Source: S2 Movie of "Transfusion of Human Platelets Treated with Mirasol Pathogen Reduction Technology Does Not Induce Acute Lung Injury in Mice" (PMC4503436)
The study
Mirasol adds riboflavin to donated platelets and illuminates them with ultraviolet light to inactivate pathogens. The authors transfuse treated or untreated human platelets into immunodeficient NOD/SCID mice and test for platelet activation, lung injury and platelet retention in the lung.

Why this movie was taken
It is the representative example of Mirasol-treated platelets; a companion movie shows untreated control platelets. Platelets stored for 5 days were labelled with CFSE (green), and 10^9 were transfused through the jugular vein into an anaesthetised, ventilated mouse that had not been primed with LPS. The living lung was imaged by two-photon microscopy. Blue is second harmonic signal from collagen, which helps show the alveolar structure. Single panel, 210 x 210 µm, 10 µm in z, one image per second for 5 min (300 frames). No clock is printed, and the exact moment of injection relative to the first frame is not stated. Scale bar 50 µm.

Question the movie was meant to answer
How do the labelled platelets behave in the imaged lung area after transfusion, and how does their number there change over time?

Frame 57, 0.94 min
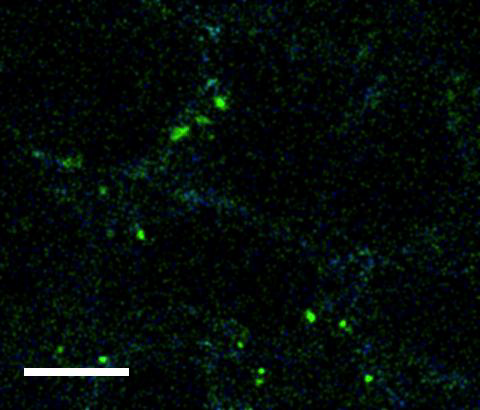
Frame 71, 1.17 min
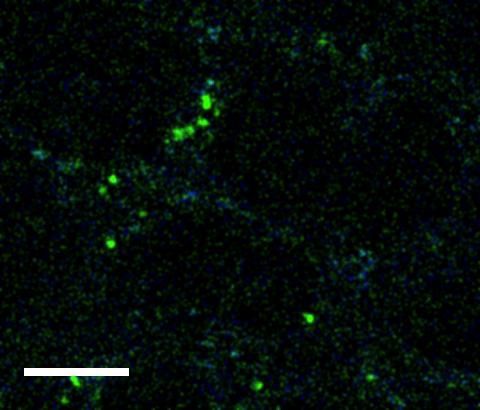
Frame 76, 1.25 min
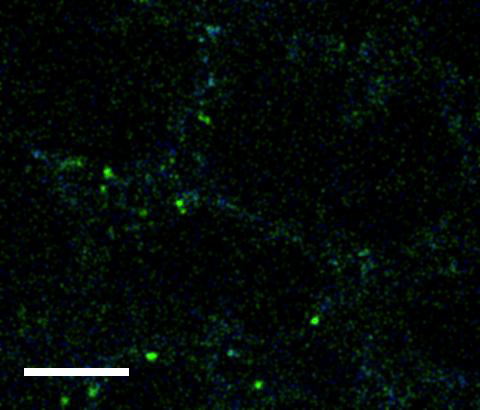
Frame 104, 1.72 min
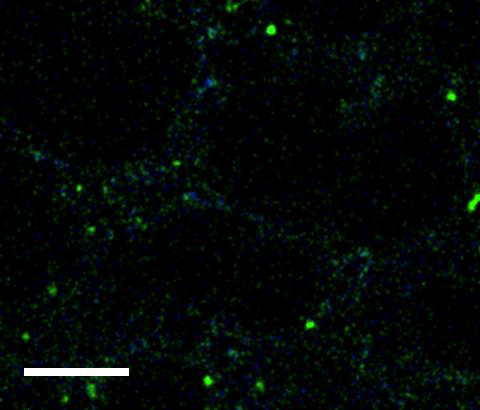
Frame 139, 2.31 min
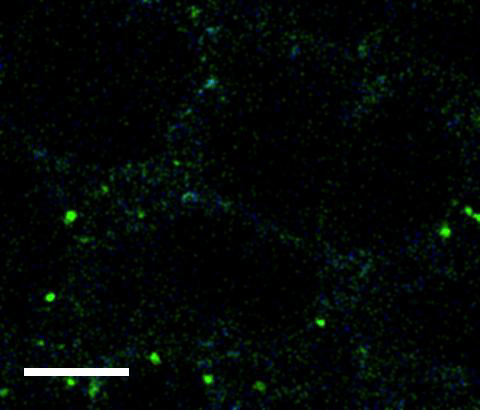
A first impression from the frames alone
A held platelet body leaves and returns to the same site, then locks there for over two minutes. Seen: the body is first held from about 0.94 to 1.17 min. It sits about 8 µm away at 1.42 min and is back by 1.56-1.72 min. It is displaced again by roughly 9-10 µm at 2.42 and 2.71 min, in different directions. By 2.84 min it is back within a few micrometres of the first site, and it barely moves to 5.00 min. The notes call this loose attachment, but they do not point out the repeated return to one location or the switch to a lock. Inference: an elastic membrane tether, a pocket at a capillary branch with reversing flow, or weak bonds maturing into firm adhesion would each fit. Simple downstream creep would not. Successive different platelets using one capture site remains possible.

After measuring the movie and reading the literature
A trapped platelet keeps returning to one spot
In a living mouse lung, one labelled human platelet (or tiny clump) twice moved about 11 to 13 micrometres away from the spot where it first stopped, came back both times with a final jump of one or two seconds, and then stayed there for the last two minutes of the film; why it came back is not known.

Two limits come first. This is one body, and why it returns could not be tested: the movie has no vessel, flow or membrane label and one frame per second.

Transfused platelets that stop in the lung are usually counted as retained or gone. The first reader noticed one that seemed to leave its stopping place, come back, leave again and settle. I tracked it in every frame from its arrival.

The observation holds. The body stops on the wall of an air space in frame 56 and is found in 245 of 245 remaining frames. After 17 s it slides 11.4 µm to the right, then jumps 9 µm back in frame 87, landing 1.5 µm from its first position. It creeps right again over about 50 s, to within 2.7 µm of the first turning point. In frames 154-156 it jumps to a third place, up along the wall, stays 13 s, and in frames 170-171 returns to within 2.1 µm of where it began. It stays there for the last 129 s. So 2 of 2 large excursions ended at the same site.

The surrounding tissue moves at most 1 px in each axis, against 23-26 px for the body, and an imposed shift was recovered. One other held body shifted by 1.6 µm around the last return, far less than the jump. Replacement by other platelets is unlikely but not excluded: there is never a gap, and in frame 154 two spots together carry about the signal of one body. Against this, the body's brightness varies about twofold, so it may change depth or be two platelets.

The path has a home site and two directions, which suggests a capillary branch with changing local flow. Slow outward movement and quick return also suit a stretchy membrane tether. I found no dye bridge, though CFSE would label so thin a strand poorly, and published tether-forming platelets were seen in LPS-treated but not NaCl-treated lungs. The 'lock' is real as a longer stay, but jitter is not clearly smaller, so firmer adhesion is not shown. The jumps coincide weakly with catches and releases elsewhere (P = 0.046, chosen afterwards).

Whether this is common is open. Tracking flagged 9 of 26 other tracks here and 7 of 23 in the drifting control; the 3 I viewed were not clean returns, and 13 were not viewed.

The paper reports the fraction remaining and shows stills in which this body looks fixed. I found no report of repeated platelet return in lung, within a limited search. The value is a caution: stills or an end count would miss this movement.

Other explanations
1. Elastic membrane tether anchored at A, about 0.25. For: slow stretch with fast recoil to one point. Against: excursion to C in a different direction; no green bridge along A-B2 or A-C above control corridors, only slight elongation at B1; in the nearest paper tether-forming platelets were found in LPS-treated but not NaCl-treated lungs, and this mouse was unprimed. CFSE is a cytoplasmic dye and such tethers are about 50-200 nm wide, so the missing bridge is uninformative. Branch and tether can both be true.
2. Platelet attached to an unlabelled host leukocyte, about 0.1. For: the early part of the second creep, about 5 µm per minute, is leukocyte-like. Against: 7-9 µm in one second is not crawling.
3. Successive different platelets at one capture site, about 0.08. For: twofold signal changes, and the 9 µm jump at frame 87 is between frames. Against: no gap, two spots only on arrival and in frame 154, roughly conserved signal there.
4. Tissue motion, reordered frames or focus: about 0.02 for the lateral jumps. Depth change may explain part of the brightness change.
5. Bonds maturing into firm adhesion as the cause of the final stay: cannot tell. One long dwell follows a few short ones, jitter is unchanged, and fewer spots are present late in the movie.

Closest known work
Nearest: PMC13385270 (opened in passages). Platelets under flow form alphaIIb-beta3-rich tethers anchored to endothelium or neutrophils; front-facing ones retract quickly; lung intravital imaging shows them after LPS or S. aureus. Same: platelets held in mouse lung vessels. Different: inflamed lungs, receptor labels, tether-forming platelets in LPS but not NaCl lungs. Left as new: two returns of one transfused human platelet body to one site in an unprimed lung, not found in those passages.
PMC5234697 (opened in passages): red cells in an artificial alveolar capillary network are trapped between posts or cross between paths. Different: red cells in vitro, no repeated return in those passages.
PMC7145899 (opened in passages): review of lung intravital work; leukocyte retention in alveolar capillaries; no matching platelet motion found.
PMC3446987 (opened in passages): UVB-treated human platelets accumulate in SCID mouse lung, in excised or sectioned tissue.
PMC5453573 (opened in passages): Mirasol whole-blood follow-up; no platelet motion found.
Dopheide et al., tether formation during platelet translocation on von Willebrand factor, is cited; not opened.

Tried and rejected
Tissue drift (registration with imposed-shift control); duplicated frames; replacement by another platelet (spot counts and roughly conserved signal; unlikely, not excluded). Came out against or empty: visible tether bridge (none at B2 or C); tighter holding after frame 171 (jitter not clearly smaller); clean repeats (none among 3 of 16 flagged tracks viewed). Weak: synchrony with other catches and releases (P = 0.046, chosen afterwards). Not run: close viewing of the other 13 flagged tracks, drift-corrected tracking in the control, a formal dwell test. Cannot be run on these files: flow direction, faster sampling, membrane label. A first registration attempt failed on a software error and was replaced in a check.

